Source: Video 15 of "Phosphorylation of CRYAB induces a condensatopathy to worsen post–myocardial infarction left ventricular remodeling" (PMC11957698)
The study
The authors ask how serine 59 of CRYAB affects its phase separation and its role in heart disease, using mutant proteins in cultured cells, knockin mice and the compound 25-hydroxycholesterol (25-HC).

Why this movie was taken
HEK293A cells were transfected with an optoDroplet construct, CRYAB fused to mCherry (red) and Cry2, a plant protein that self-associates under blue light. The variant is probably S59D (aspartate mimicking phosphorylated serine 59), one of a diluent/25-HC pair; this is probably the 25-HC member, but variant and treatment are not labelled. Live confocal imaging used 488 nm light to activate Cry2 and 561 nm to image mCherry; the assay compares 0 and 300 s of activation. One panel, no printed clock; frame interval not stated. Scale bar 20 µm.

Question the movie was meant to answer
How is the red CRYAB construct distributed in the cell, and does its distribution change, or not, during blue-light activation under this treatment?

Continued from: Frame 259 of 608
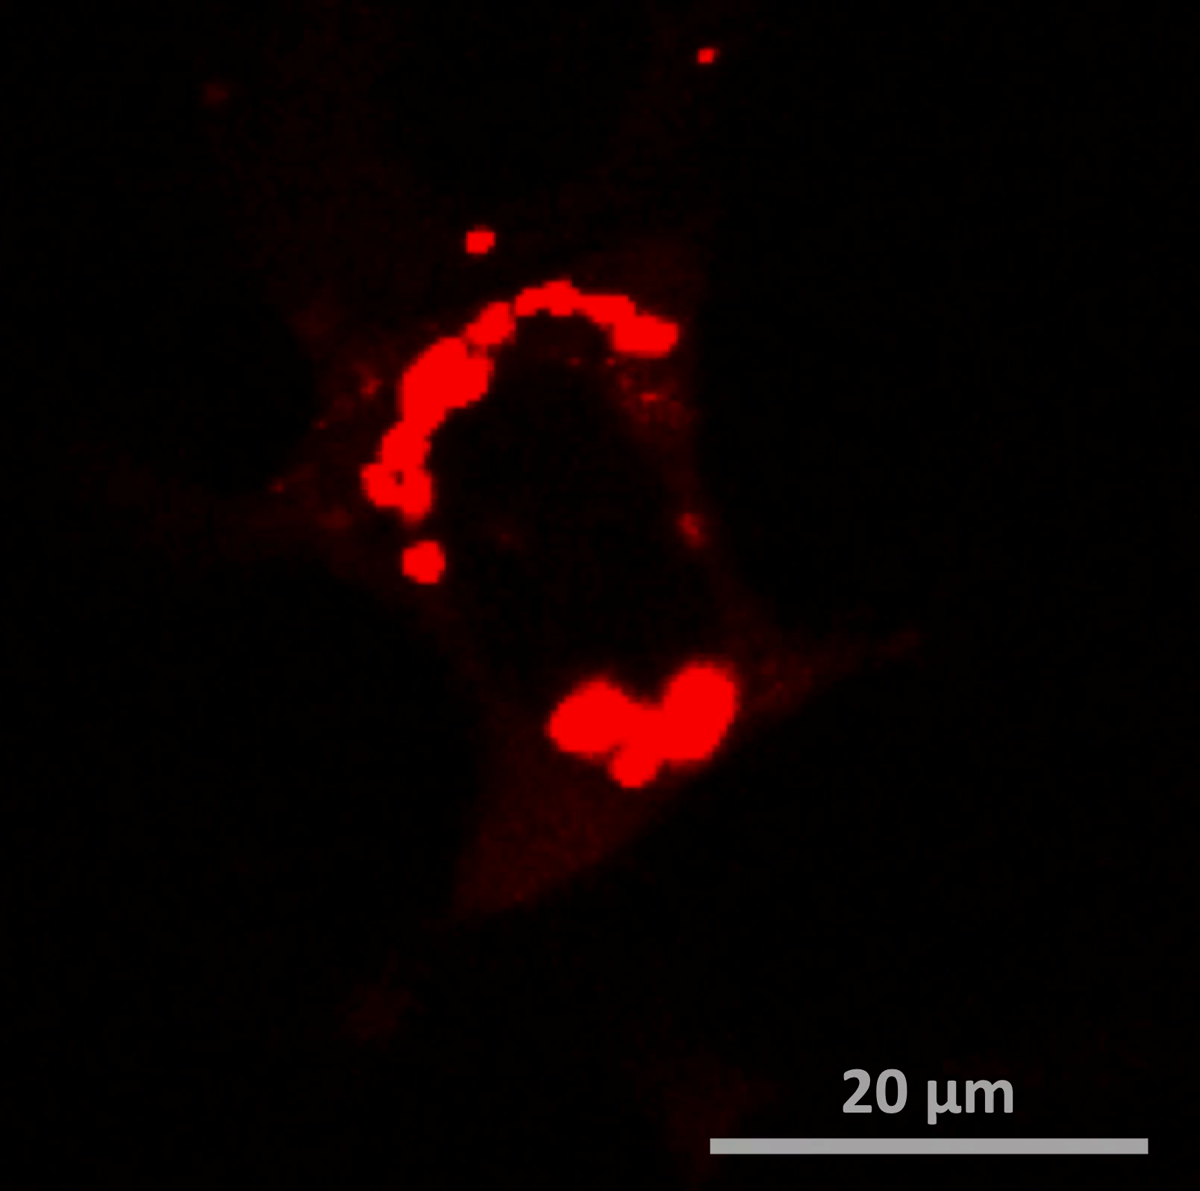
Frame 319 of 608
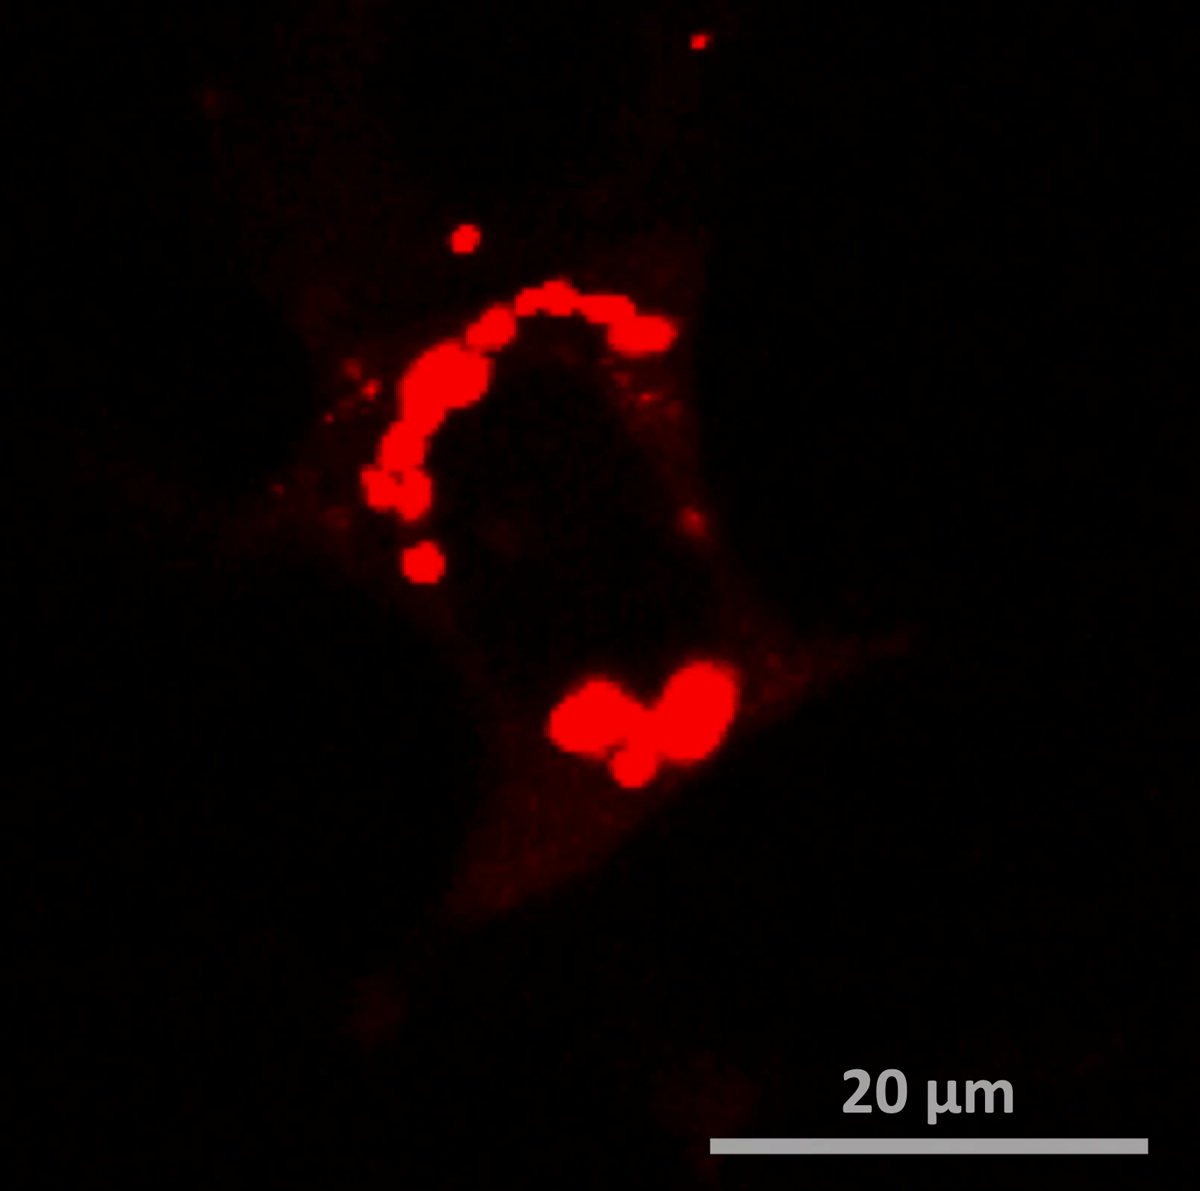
The small CRYAB assemblies stay mobile without visibly enlarging, while the main cell's large bodies hold their places. In the neighbouring cell, the particle near the border ends about 0.7 µm farther along it. The punctum on that cell's flank ends about 0.7 µm farther from the main cell, again with partial returns, so its outward bias now spans several intervals. Intermittent transport along the cytoskeleton in that flank becomes more plausible, though biased-looking diffusion remains possible.

Beside the chain's left flank, haze resolves into sharp puncta that persist rather than blinking out. This could signal local Cry2-driven clustering of soluble CRYAB. The case is weak, because puncta at the chain's other end fluctuate without a trend and the haze beyond the lobed cluster holds steady within a few per cent, so nothing shows a matching loss of the soluble pool; two particles settling into focus would look the same.

In the chain, the linking body now keeps a broad contact, over 1 µm, with the largest body and only a narrow neck to the crest. The contact has lasted many updates without rounding, which fits adhesion better than liquid fusion.

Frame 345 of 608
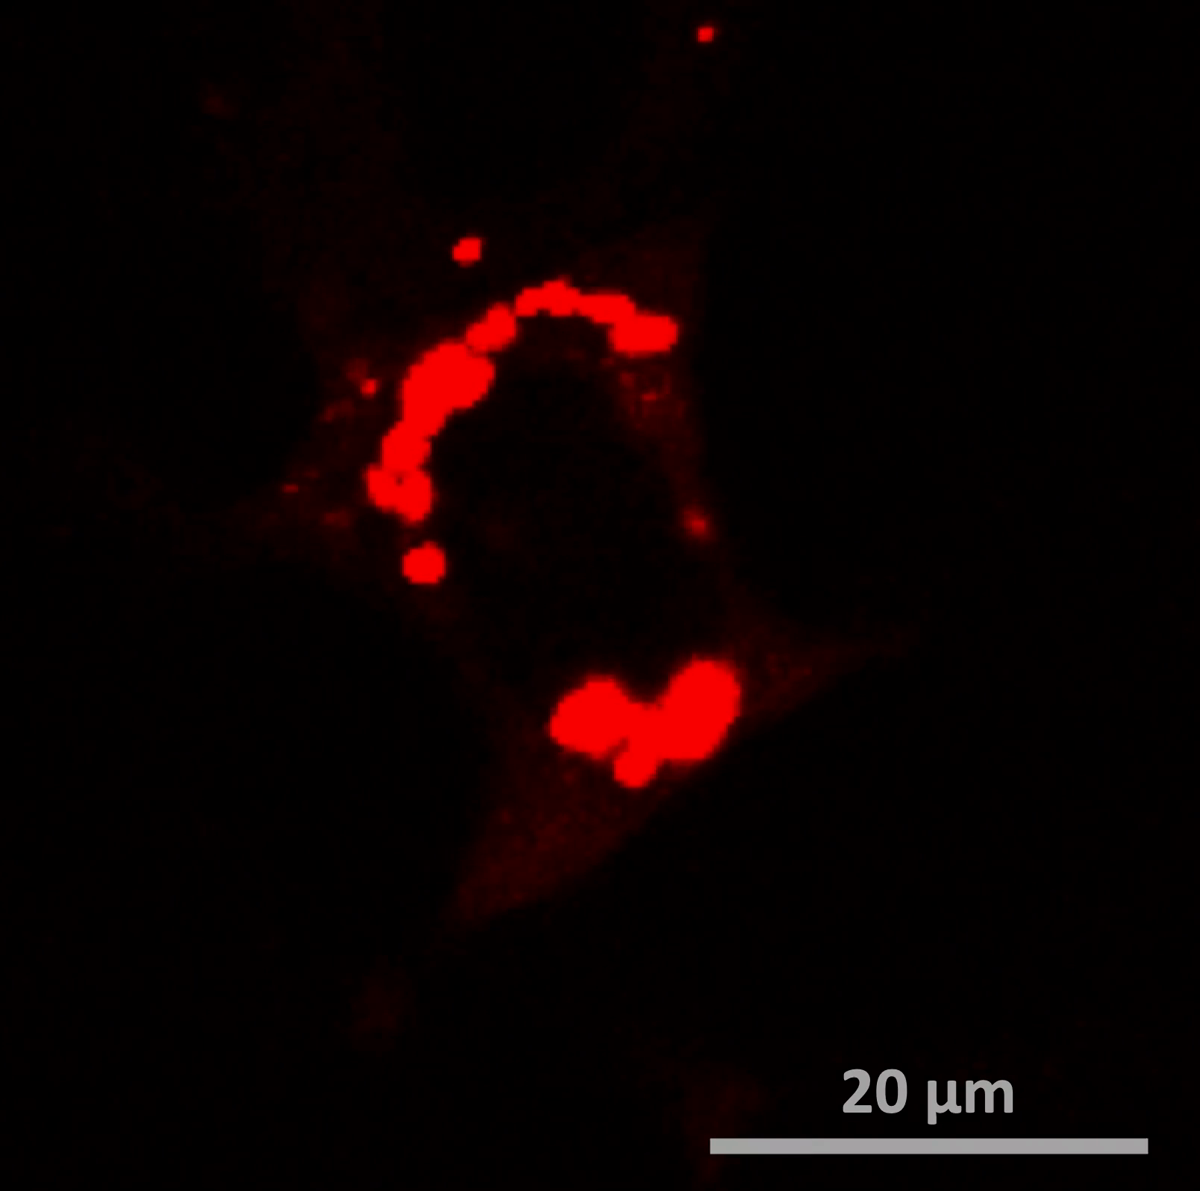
The small CRYAB assemblies keep shifting between sharp puncta and haze without a net gain in condensed protein. Of the puncta that had sharpened beside the chain's left flank, one remains distinct while its companion and others blur, and those beneath the chain's right-hand end soften too. The haze beyond the lobed cluster is unchanged. Partial reversal without any loss from the soluble pool weakens my suggestion of local Cry2-driven clustering and argues against bleaching; small movements through the focal plane are the likelier cause.

The particle in the neighbouring cell stays nearly still, then steps about 0.5 µm back toward the border at the end, at unchanged size. The punctum on that cell's flank ends about 0.5 µm away, partly farther out and partly sideways, so intermittent transport there remains plausible. The large bodies keep their clefts and places, still without fusion.

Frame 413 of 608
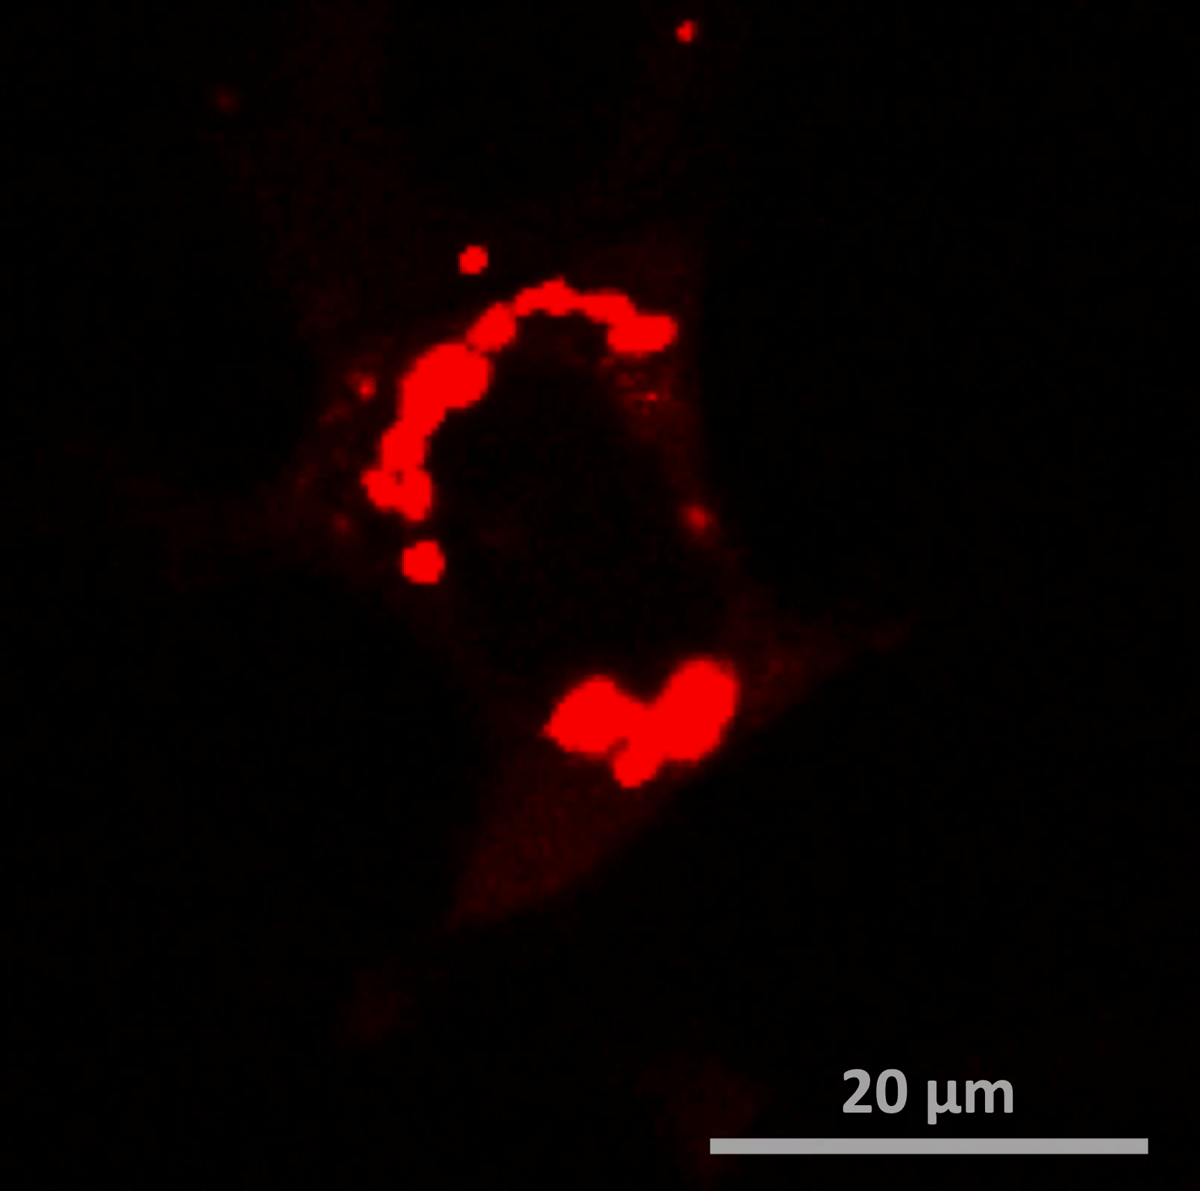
The small CRYAB assemblies keep wandering without visible net growth, and a possible merger beside the chain's left flank does not hold up. There, a hazy companion sharpens into a second punctum next to the existing one; the pair then blurs into an elongated spot and ends as one punctum with haze beside it. Two small assemblies could have coalesced, but the remaining punctum is no larger than before and the combined signal falls rather than being conserved, so movement of the companion out of the focal plane is likelier.

The particle in the neighbouring cell retreats from the border, then oscillates, moving about 0.8 µm toward it, back, and toward it again, all without growth. The punctum on that cell's flank first edges about 0.5 µm farther out, then gives this back while drifting about 0.9 µm sideways overall, so the case for transport along that flank is weakened.

In the main cell, the linking body's neck to the crest broadens again to about 0.7 µm while its broad contact with the largest body persists, and the far cluster keeps its clefts. With the cytoplasmic pool still present, there is no visible net condensation.

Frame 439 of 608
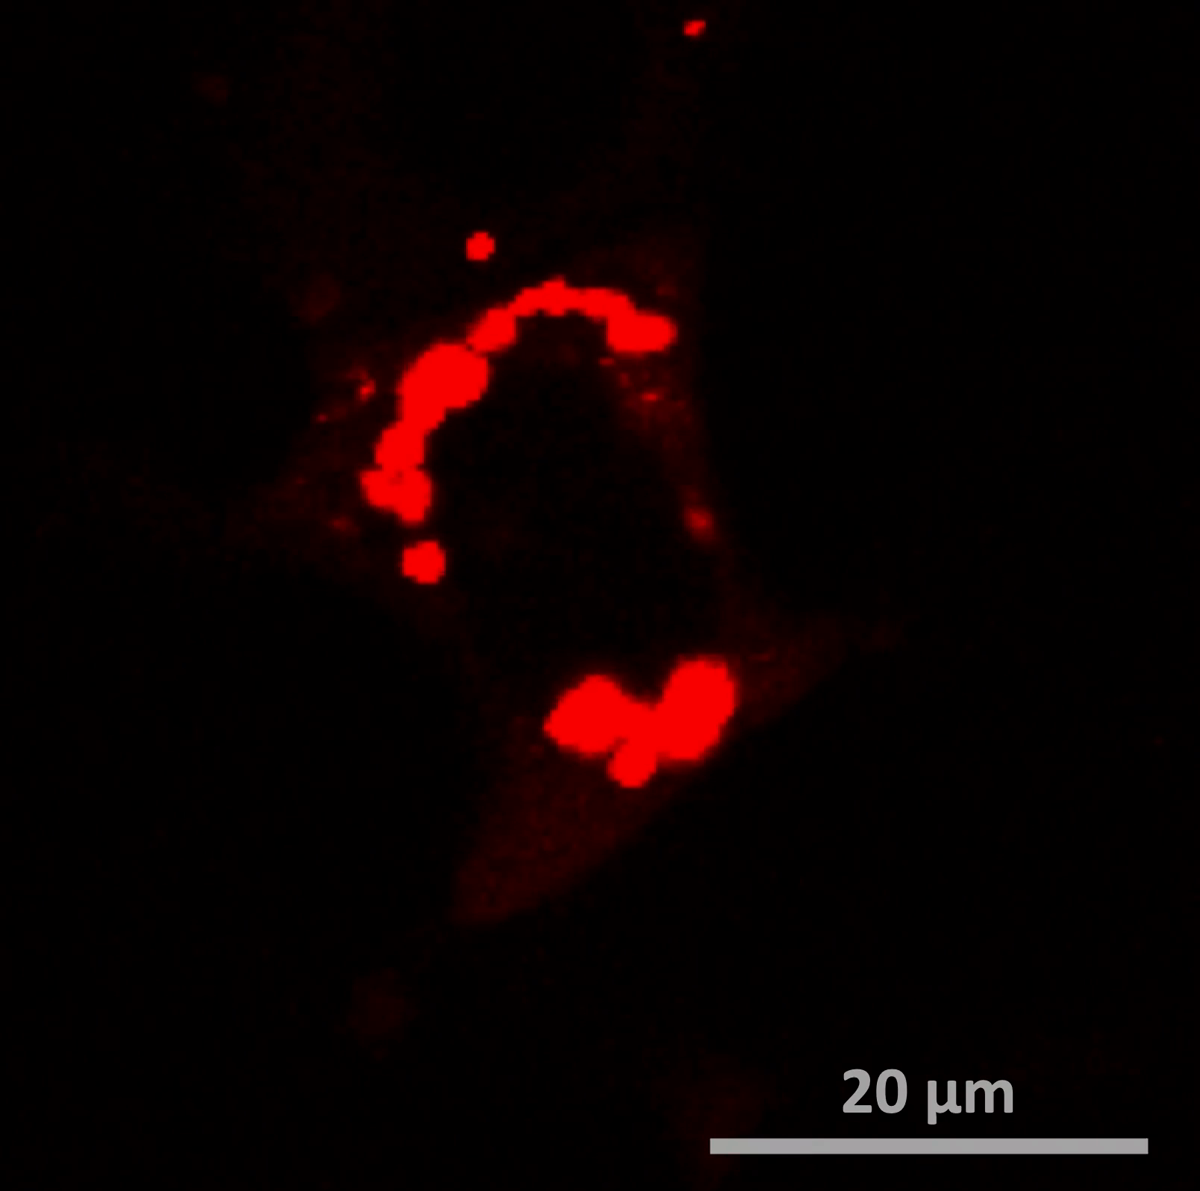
The neighbouring cell's CRYAB particle reverses again, moving about 0.7 µm away from the border in two short steps and undoing most of its last approach. With the main cell's large bodies nearly stationary, this is real movement, and its repeated reversals fit confined wandering. The punctum on the neighbour's flank shifts only about 0.5 µm, first outward and then mostly sideways, so directed transport there gains no support.

Beside the chain's left flank in the main cell, the single punctum gives way to an irregular group of finer spots, and spots beneath the chain's right-hand end also sharpen. Local Cry2-driven clustering could do this, but similar spots have reversed before, and the persisting cytoplasmic haze shows no matching loss of soluble CRYAB.

Both crest junctions remain joined, and the small hole between the lobes at the chain's lower end has nearly closed, continuing a slow decline seen since early in the movie. Those lobes may be very slowly coalescing or being pressed together; a waist still marks where they meet the body above, so fusion is not complete.

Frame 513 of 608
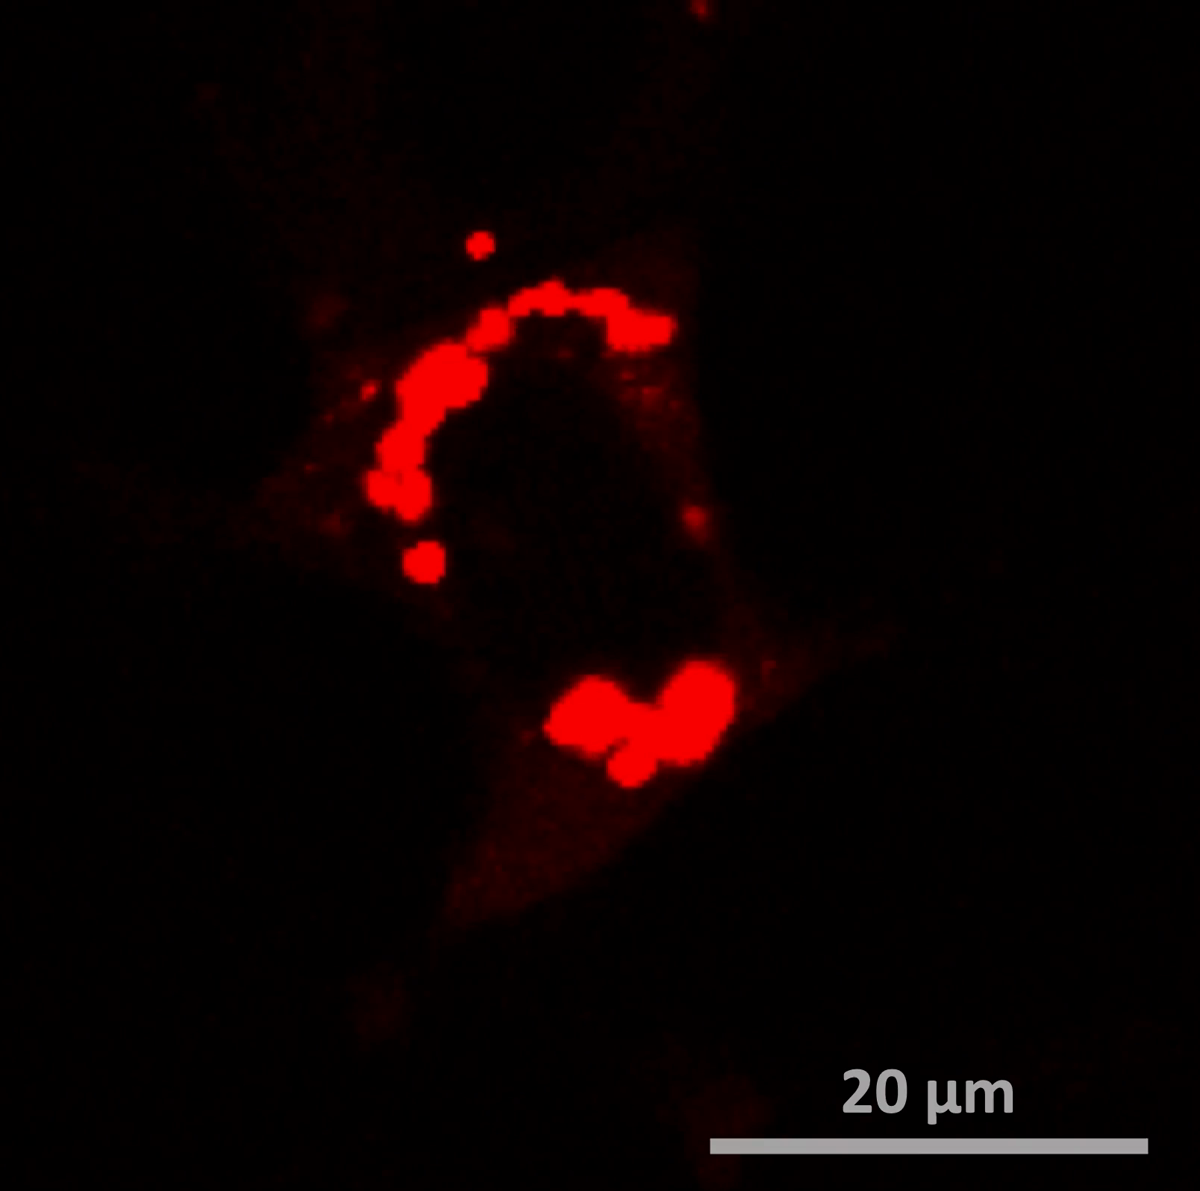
The large CRYAB bodies stay arrested beside the nucleus while the neighbouring cell's small assemblies continue to wander. The particle near the border drifts about 0.5 µm, partly toward the border, returns, then holds almost still, with no net displacement or growth; its later stillness suggests tighter confinement than before. The punctum on that cell's flank advances away from the main cell in small steps, reaches the edge of the field, then dims and draws back slightly. This restores some support for intermittent transport along that flank, although its partial loss from view prevents further tracking.

Beside the chain's left flank in the main cell, the finer spots fade back to one clear punctum, and those beneath the right-hand end sharpen midway before blurring. A small punctum becomes distinct beside the far cluster. This turnover again fits movement through focus better than lasting Cry2-driven nucleation, as the cytoplasmic haze persists.

Along the crest, the linking body's neck thins to a narrow contact while the neighbouring junction narrows and broadens again. Neither progresses toward fusion.

